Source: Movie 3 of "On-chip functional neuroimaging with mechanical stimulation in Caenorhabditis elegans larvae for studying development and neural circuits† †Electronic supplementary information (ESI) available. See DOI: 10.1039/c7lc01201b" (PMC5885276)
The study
The authors build microfluidic devices in which pressure-driven PDMS membranes press on a chosen region of a small C. elegans larva held in a narrow channel, while neuronal calcium is imaged.

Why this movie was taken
It records AVM, a gentle touch receptor neuron, in a larva cultured 22-23 h after hatching at 20 °C (L2 study). The neuron expresses GCaMP6 (green, calcium sensor, brighter when calcium rises) and RFP (red, reference used to reduce movement artefacts). Left panel: the same field in green (left) and red (right), false colours; white outlines show where the software tracks the neuron. Right panel: graph of the green/red ratio change (ΔR/Ro) against time, 0-60 s; a red circle marks the current time point. A 1 s, 50 psi anterior stimulus is given 10 s after recording starts. Exposure 100 ms; playback 5x. No scale bar.

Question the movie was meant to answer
Does the calcium signal in AVM change when the anterior body of a young larva is pressed, and if so how and over what time?

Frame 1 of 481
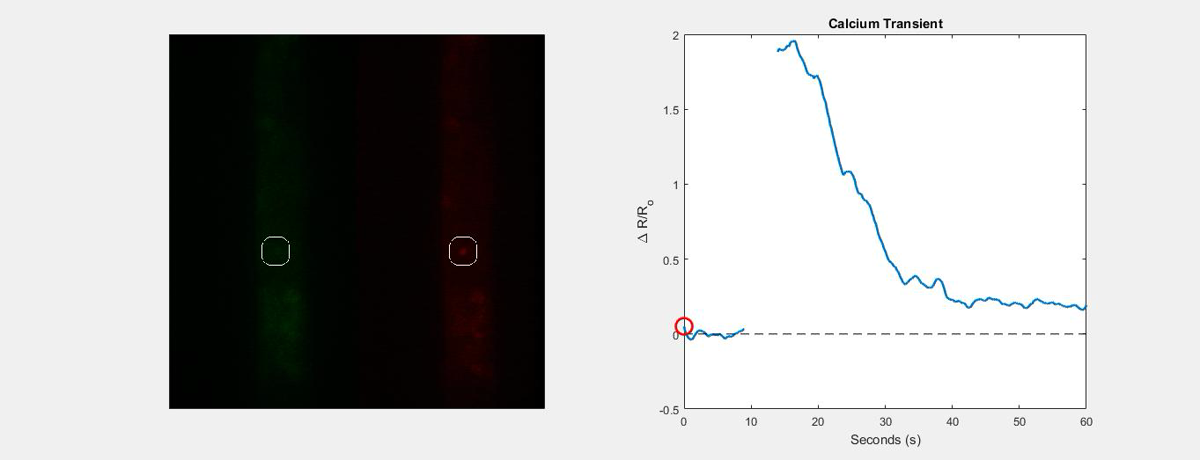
AVM is one of six gentle touch receptor neurons in *C. elegans*. It arises after hatching from the Q neuroblast lineage, so in this L2 larva it is a recently differentiated cell. Its process runs forward along the ventral midline, close against the cuticle. Other work shows that pressing the skin opens MEC-4/MEC-10 sodium channels in that process; the resulting depolarization probably admits calcium through voltage-gated channels, and GCaMP6 reports the rise. In older animals AVM drives interneurons that promote backing away from anterior touch. The membrane will press the anterior body for 1 s at 10 s, testing whether so young an AVM already responds and how quickly it restores its calcium.

For now AVM is at rest. The RFP reference shows the small, compact soma, while GCaMP6 there barely rises above the surrounding tissue, as expected when pumps and exchangers hold cytosolic calcium low. The ratio at time zero is about 0.05, and the pre-drawn trace stays near zero until about 9 s, so confinement in the channel is not causing large calcium swings. The trace then breaks until about 14 s, so it will not show the rise itself. The granular glow beyond the soma, present in both channels, is probably gut autofluorescence rather than neuronal calcium.

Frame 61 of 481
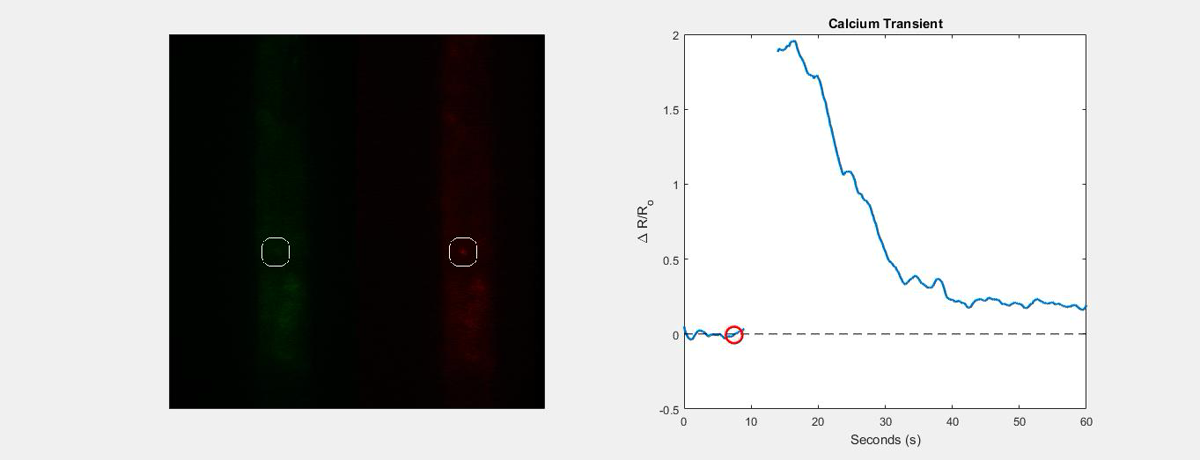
AVM stays at rest through the first 7.5 s, before the membrane presses. Its GCaMP6/RFP ratio wanders only between about -0.04 and 0.05 and ends near zero, with no step or sustained climb. Zero is presumably set by this pre-stimulus period, so the steadiness is what matters: calcium entry and removal appear balanced, and no spontaneous transient large enough to register occurs. Ripples this small probably reflect noise from a dim soma rather than calcium events.

The RFP-marked soma holds its place while the granular glow of the probable gut shifts in texture, suggesting slight internal movement or a focus change. AVM's ratio does not jump with it, so neither this movement nor steady confinement is measurably activating the neuron. That fits touch receptor neurons in older animals, which respond mainly to changes in pressure and adapt to constant load.

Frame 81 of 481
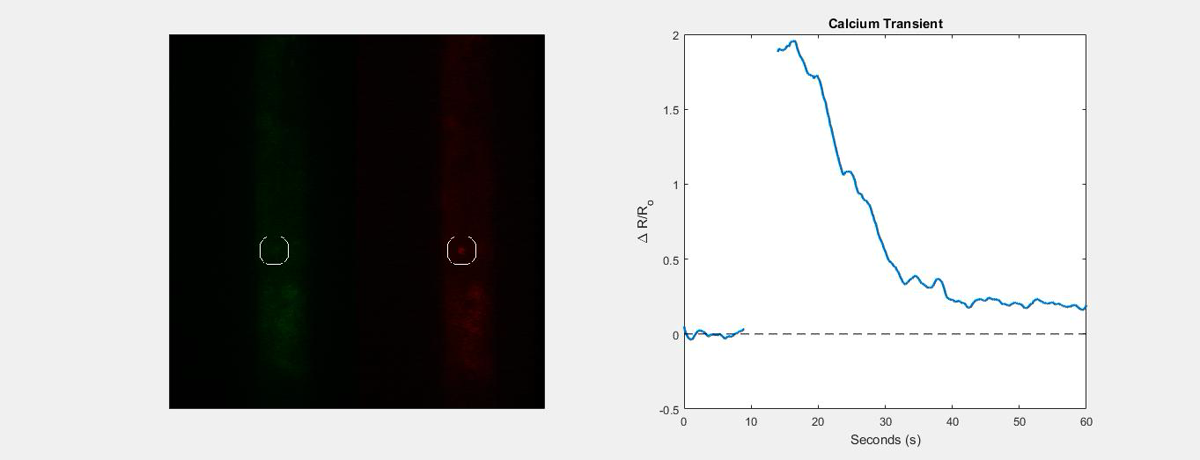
AVM reaches the scheduled moment of the press, 10 s, still looking unactivated. Its GCaMP6/RFP ratio drifts from about zero to 0.03 by 9 s, but that climb stays within the earlier baseline ripple and comes before the stimulus, so it is not a touch response. After 9 s there is no ratio to read. In the image, GCaMP6 at the soma remains as dim as the surrounding tissue while RFP still marks the cell in nearly the same place, so no large calcium rise or displacement has begun.

That is reasonable at stimulus onset. In older animals the touch channels open within milliseconds of indentation, but calcium must then accumulate in the soma and bind GCaMP6, which takes longer. The channels could therefore be opening now without a visible signal. The gap in the trace probably excludes the period when pressing moves or defocuses the soma, so the coming rise must be judged from the image alone.

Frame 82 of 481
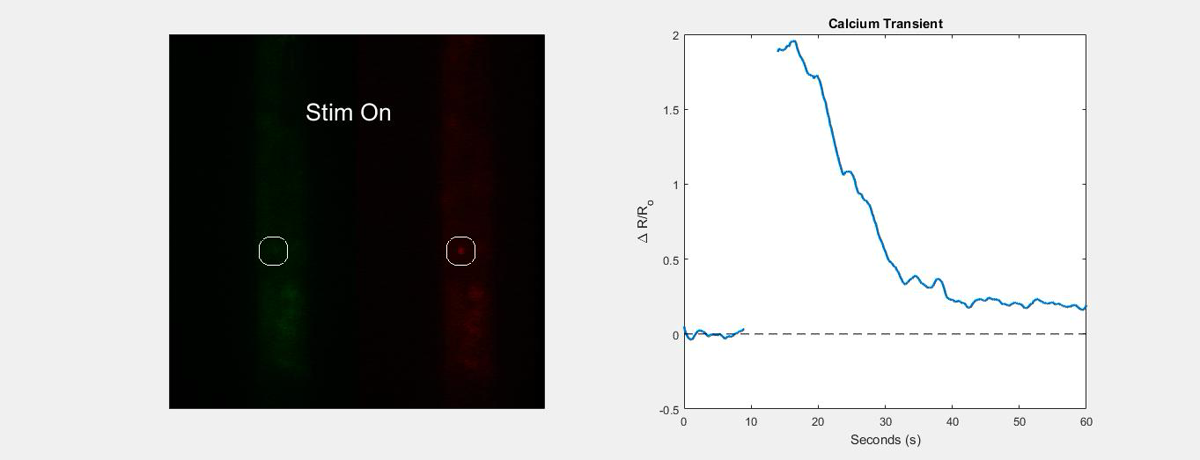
AVM has just entered its 1 s press, marked by "Stim On", but its soma shows no calcium response yet. GCaMP6 there is still no brighter than the surrounding tissue, while RFP marks a compact soma in almost the same place. Only about an eighth of a second separates these frames, so this silence does not mean the young neuron is insensitive.

The label probably marks the pressure command, and the membrane may still be deflecting. If the skin is already indented, touch channels along the process could be passing current, which in older animals begins within milliseconds. The soma would lag because depolarization must spread to it, calcium must build up there, and GCaMP6 must bind it.

The soma is neither visibly displaced nor defocused, so the press has not yet disturbed the imaging at the cell body. A GCaMP6 rise with RFP steady would therefore point to calcium rather than movement.

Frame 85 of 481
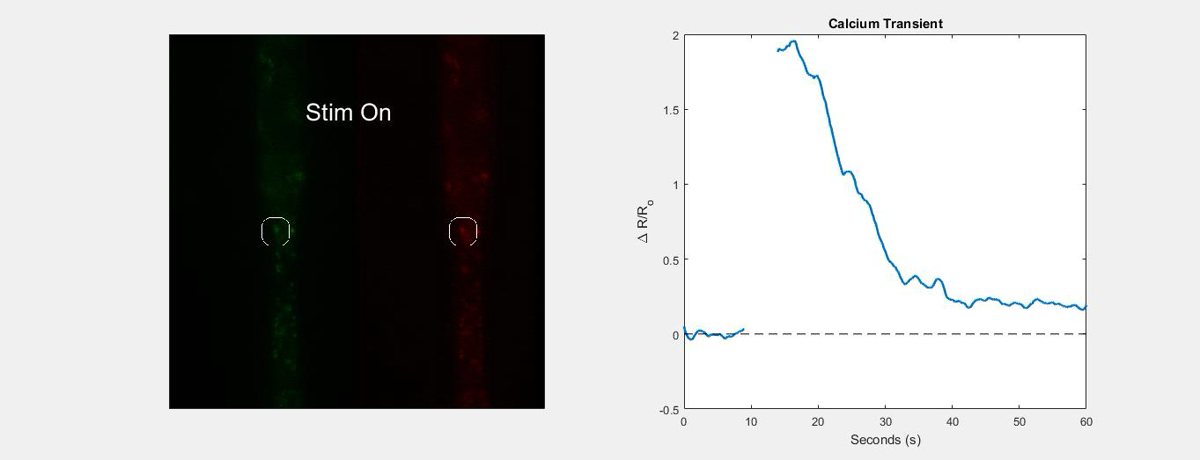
The press now visibly squeezes the larva. Between 10.25 and 10.5 s the body narrows to about three-fifths of its width, from just beside AVM through the whole stretch of granular, probable-gut glow, while the body on AVM's other side keeps nearly its full width. AVM therefore sits at the edge of the pinch. The RFP-marked soma first fades, and the tracked spot then lies about half a body width farther from the pinched stretch. The worm is a fluid-filled tube, so squeezing one region probably pushes tissue out beyond it. The membrane takes about three tenths of a second to load the body after "Stim On".

This strain probably reaches AVM's process and opens its touch channels, but calcium entry is not yet demonstrated. GCaMP6 shows a small spot at the tracked soma, yet sharp granules, probably autofluorescent gut granules, appear in both channels along the whole visible body at the same moment, meaning a new focal plane. The RFP spot is also less compact, with a granule close by that could confuse tracking. This supports the earlier guess that motion explains the gap in the trace.

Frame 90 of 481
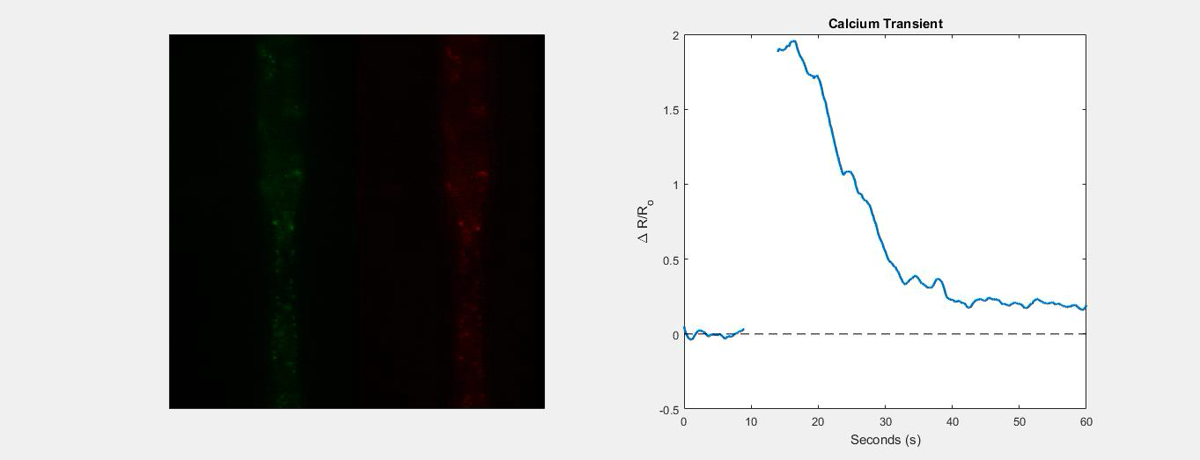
The press holds the larva pinched through the rest of its labelled 1 s, so AVM's process is probably still under load, but these frames cannot show whether calcium is entering. Two neighbouring spots sharpen together where the body narrows into the pinch, in both GCaMP6 and RFP channels. A calcium rise should brighten GCaMP6 without RFP, and both spots have about the same balance of the two channels, so this looks more like tissue brought into focus. The software drops its outline within about a quarter of a second, and either spot could be AVM or a granule. The "soma shift" I described earlier may therefore partly be the tracker moving to another spot.

The tissue then stays nearly still and the narrowing does not relax, even just after "Stim On" disappears at about 11 s. Membrane release therefore lags the command, as its onset did. If the membrane presses the anterior body as stated, the pinched, granular side of AVM is probably the head side, though no head is visible to confirm it. In older animals, touch receptor neurons can respond again when pressure is released (PMC6692131), so load and release could both contribute calcium.

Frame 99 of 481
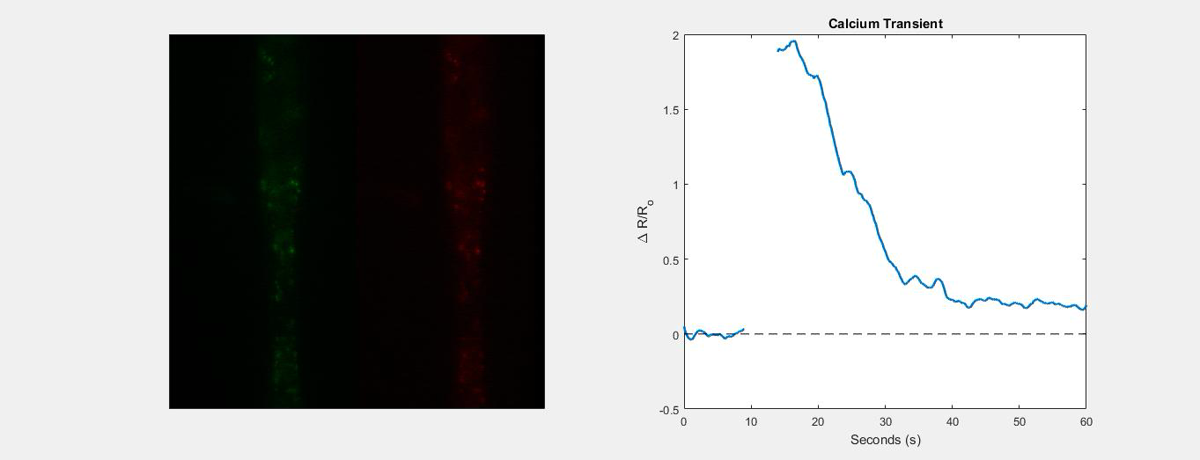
The membrane is still pressing the larva, more than a second after the stimulus label ended: the pinched stretch stays at about three-fifths of its resting width through 12.25 s. AVM's process has therefore probably been deformed for about 1.8 s so far, well beyond the nominal 1 s.

Within this held pinch the tissues slide toward the pinched, granular stretch, opposite to the shift during loading. The movement starts about 0.2 s after the last note, is fastest at first and then slows. The two neighbouring spots travel about half a body width, farther than the granule cluster on their far side, so the tissue between them lengthens by roughly a third. Because the narrowing does not relax, this is not recoil. The larva may be pulling itself through the constriction with its own muscles, or fluid and gut contents may be redistributing under load.

For AVM, sliding under a held press could itself change skin strain and open touch channels. Calcium may therefore be entering now, but these frames do not show it: the two spots change together in GCaMP6 and RFP, and the tracker has not recovered the soma.

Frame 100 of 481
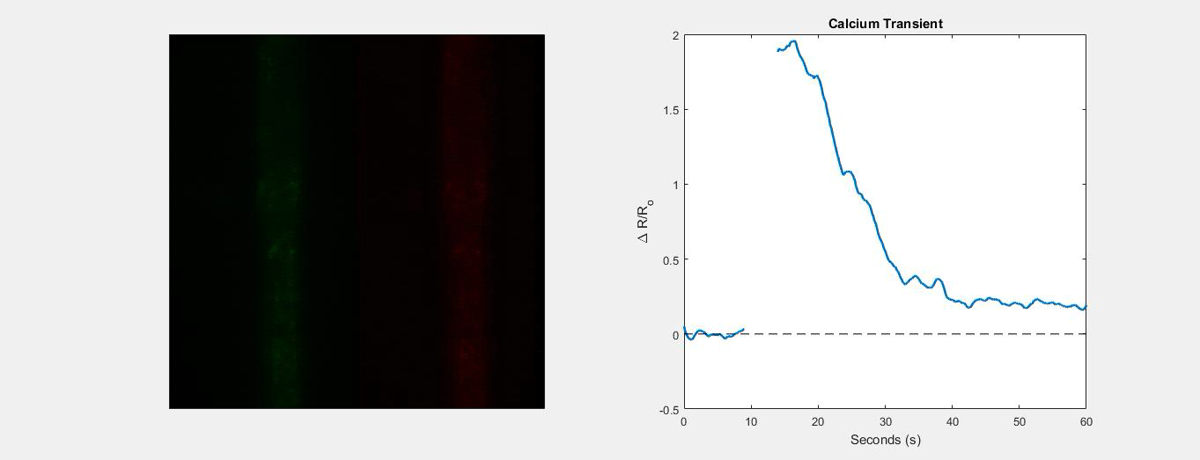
The membrane is now letting go. Between 12.25 and 12.4 s the pinched stretch widens from about three-fifths to about four-fifths of its resting width, roughly 1.3 s after the stimulus label ended. Together with the onset near 10.4 s, this means AVM's process was loaded for about 1.9 s rather than 1 s.

As the body re-expands, granules along its visible length blur together in the GCaMP6 and RFP channels while barely moving along it. That is expected when a squeezed tube rounds out and its tissues leave the focal plane, and a calcium change in one neuron could not do it. Unloading is a pressure change in its own right, and in older animals touch channels open at release much as they do at onset (PMC6692131), so this may be a second moment of channel opening. AVM's soma is not identifiable or outlined here, so its calcium could be rising unseen.

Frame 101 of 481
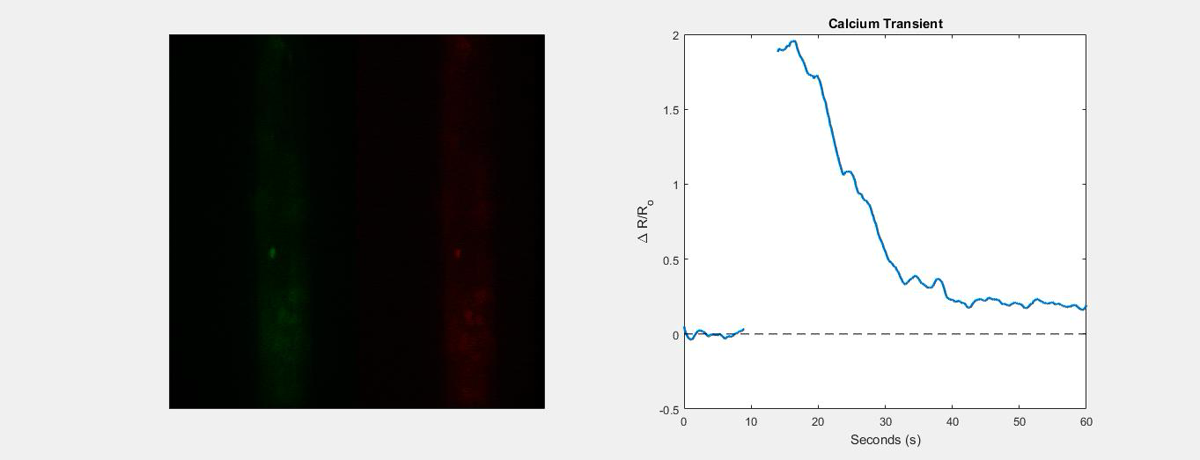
AVM's soma probably comes back into view here with its calcium already raised, the first clear image evidence of a response to the press. By 12.5 s the body has regained its full width, and a single compact spot stands beside the probable gut in both channels, where the resting soma lay. Before the press, GCaMP6 there barely exceeded the surrounding tissue; now it stands out clearly, while RFP is about as bright as before. A return to focus alone should restore the old dim GCaMP6 level.

The appearance within an eighth of a second reflects refocusing as the larva rounds out, not the speed of calcium entry. The body was released only about an eighth to a quarter of a second ago, so much of this calcium probably entered while the press was still held, through touch channel current and then voltage-gated calcium channels. Release could be adding more, and the two cannot be separated here. The tracker has not outlined the cell, and a granule remains possible. One of the paired spots seen during the press lay almost exactly where this soma now appears, so it may have been AVM, but its two channels gave no sign that set it apart from its neighbour.

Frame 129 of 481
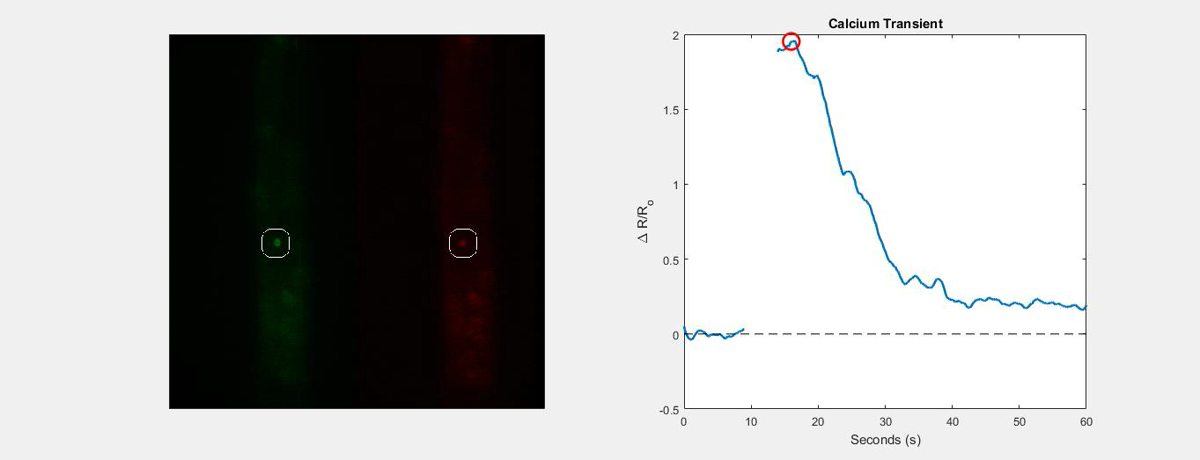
AVM finishes most of its calcium rise and then holds it high after the press. By 12.75 s the tracker has outlined the compact spot that refocused at 12.5 s, and it follows that same spot continuously to 16 s, so my doubt that it was a granule is largely answered. In the images, GCaMP6 relative to RFP at this soma is about two-thirds of its later height at 12.5 s, gains most of the remainder by about 13.3 s, and creeps up slightly to 16 s, while RFP hardly changes. Some of the rise therefore follows release of the body, whether from channels reopened at release or from slower calcium build-up and sensor binding. The plotted ratio returns at about 1.9 near 14 s and reaches about 1.95 at 16 s, almost three times baseline.

The soma and gut granules slide together, slightly toward the gut and then back by about a third of a body width, yet the ratio barely changes, so movement is not producing the signal.

A plateau more than 3 s after the body was released probably means that calcium entry or release still roughly balances removal. Lingering voltage-gated entry, release from internal stores or slow clearance could each contribute. In adults of related experiments, AVM's ratio also peaks shortly after the stimulus ends and then declines slowly (PMC5575793).

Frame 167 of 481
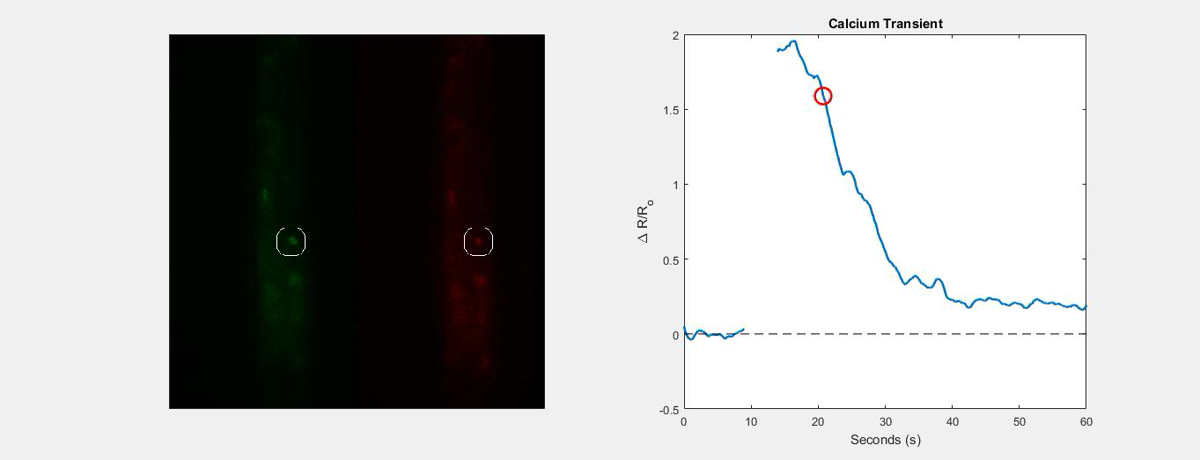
AVM has begun lowering its calcium, about 4 s after the body was released. Its GCaMP6/RFP ratio holds near 1.95 until about 16.5 s, falls to 1.73 by 18.5 s, pauses, then drops again to about 1.6 by 20.75 s. Removal by pumps, exchangers and perhaps store uptake now probably outpaces entry. Only about a fifth of the rise has been cleared, far slower than GCaMP6 usually releases calcium, so persistent calcium, not just a slow sensor, is keeping the signal up.

A second labelled structure comes into focus from about 18.5 s: a slender, spindle-shaped body along the opposite edge of the larva, about one body width from AVM and away from the gut. It is bright in RFP and almost as bright in GCaMP6, unlike the gut. It is probably another touch neuron, perhaps ALM, since strains of this kind use a promoter shared by all six (PMC5575793), or less likely part of AVM's own process. If so, the press may have raised calcium in more than one touch neuron.

The soma meanwhile shifts from mid-body toward one side between about 17.5 and 20 s, while the nearest gut granule draws toward it, as a slight roll with local, probably muscular, shortening would do. The ratio drops again after the sideways shift stops, so movement alone does not explain the decline.

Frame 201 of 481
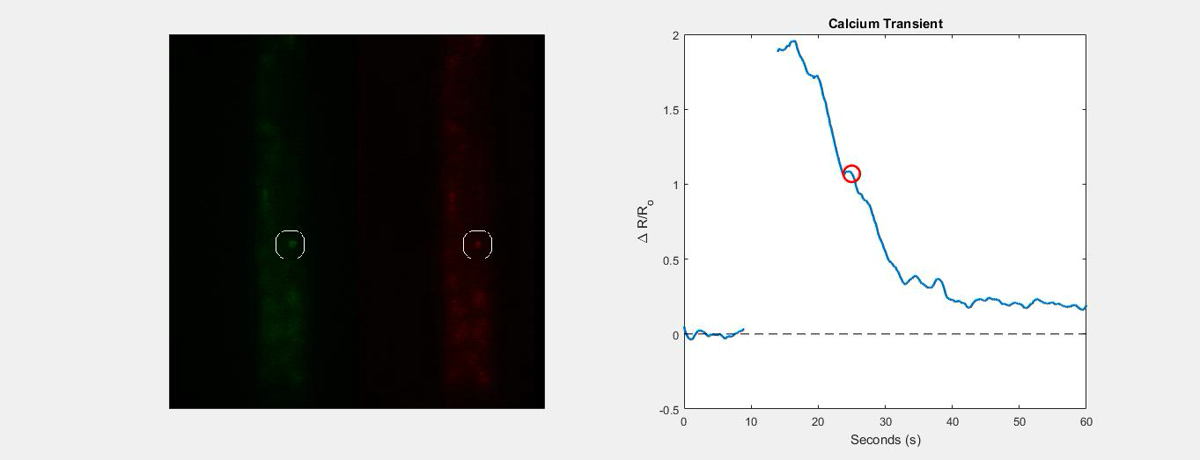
AVM is now clearing calcium faster. Its GCaMP6/RFP ratio falls from about 1.6 to 1.07 between 20.75 and 23.6 s, nearly twice the rate of the first decline, then levels off until 25 s. Almost half the rise is gone, and GCaMP6 in the soma dims while RFP still marks it. The soma barely moves during the steep fall and the gut's own GCaMP6/RFP balance stays flat, so this is the cleanest evidence so far for calcium removal rather than motion or changing light.

The spindle-shaped body beside AVM clears too: its GCaMP6 fades relative to a strengthening RFP, from about 0.85 to 0.6 by 24 s. That parallel fall supports its being a second touch neuron, or part of AVM, recovering from the same press, rather than a gut granule.

A decline that speeds up suggests that calcium entry or release is now shutting off, probably as the membrane repolarizes and voltage-gated channels close, leaving pumps and exchangers unopposed. GCaMP6's cooperative binding, or near-saturation, could also have flattened the earlier plateau, which I read too simply as balanced fluxes.

The levelling begins before the gut granules slide away from AVM, between 24.25 and 25 s, widening their gap by well over half. That probable relaxation of the earlier shortening therefore did not start the pause, which may be noise or brief residual entry.

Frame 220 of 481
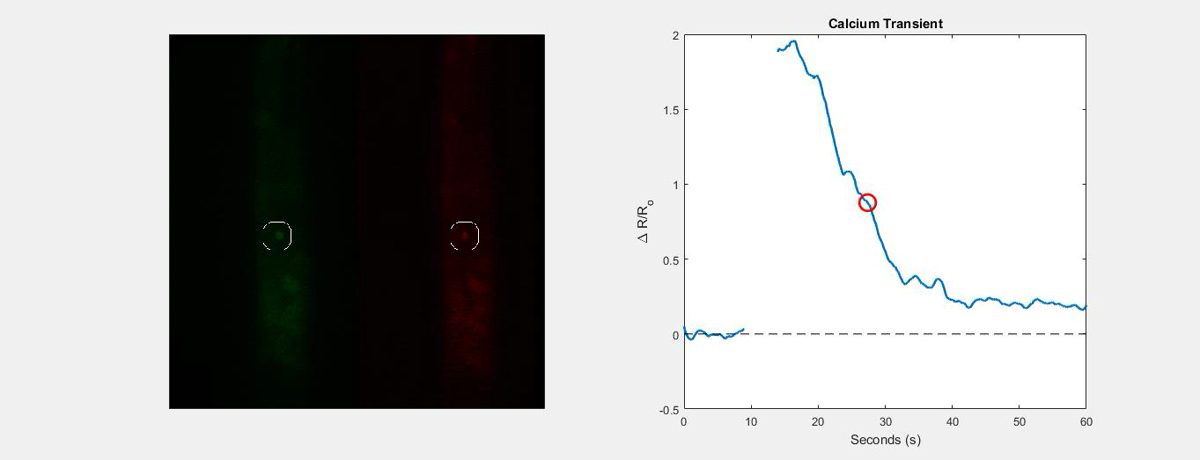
AVM resumes clearing calcium, passing half-recovery at about 25.75 s, about 13 s after the body was released. Its GCaMP6/RFP ratio falls from 1.07 to 0.93 by 26.25 s, then eases to 0.88 by 27.4 s. Pumps and exchangers probably still outpace entry, but the net rate is less than half that of the steep fall before 23.6 s. The decline so far comes in steps, so the clean, final shutoff of entry I suggested earlier is too simple. Brief residual entry or store release could slow it, as could noise.

The faster part here coincides with the soma returning from the body's edge to mid-body while the spindle-shaped second body drops out of focus. The larva has probably rolled back, reversing the earlier sideways shift, so some of that drop may be optical. The gut granules finish sliding away from AVM by about 25.5 s and then turn back toward it, closing part of the gap again, as a relaxation followed by renewed shortening would do. The ratio does not rebound during this stretching and shortening, which favours real, incomplete clearance and gives no sign that the larva's own movement excites AVM.

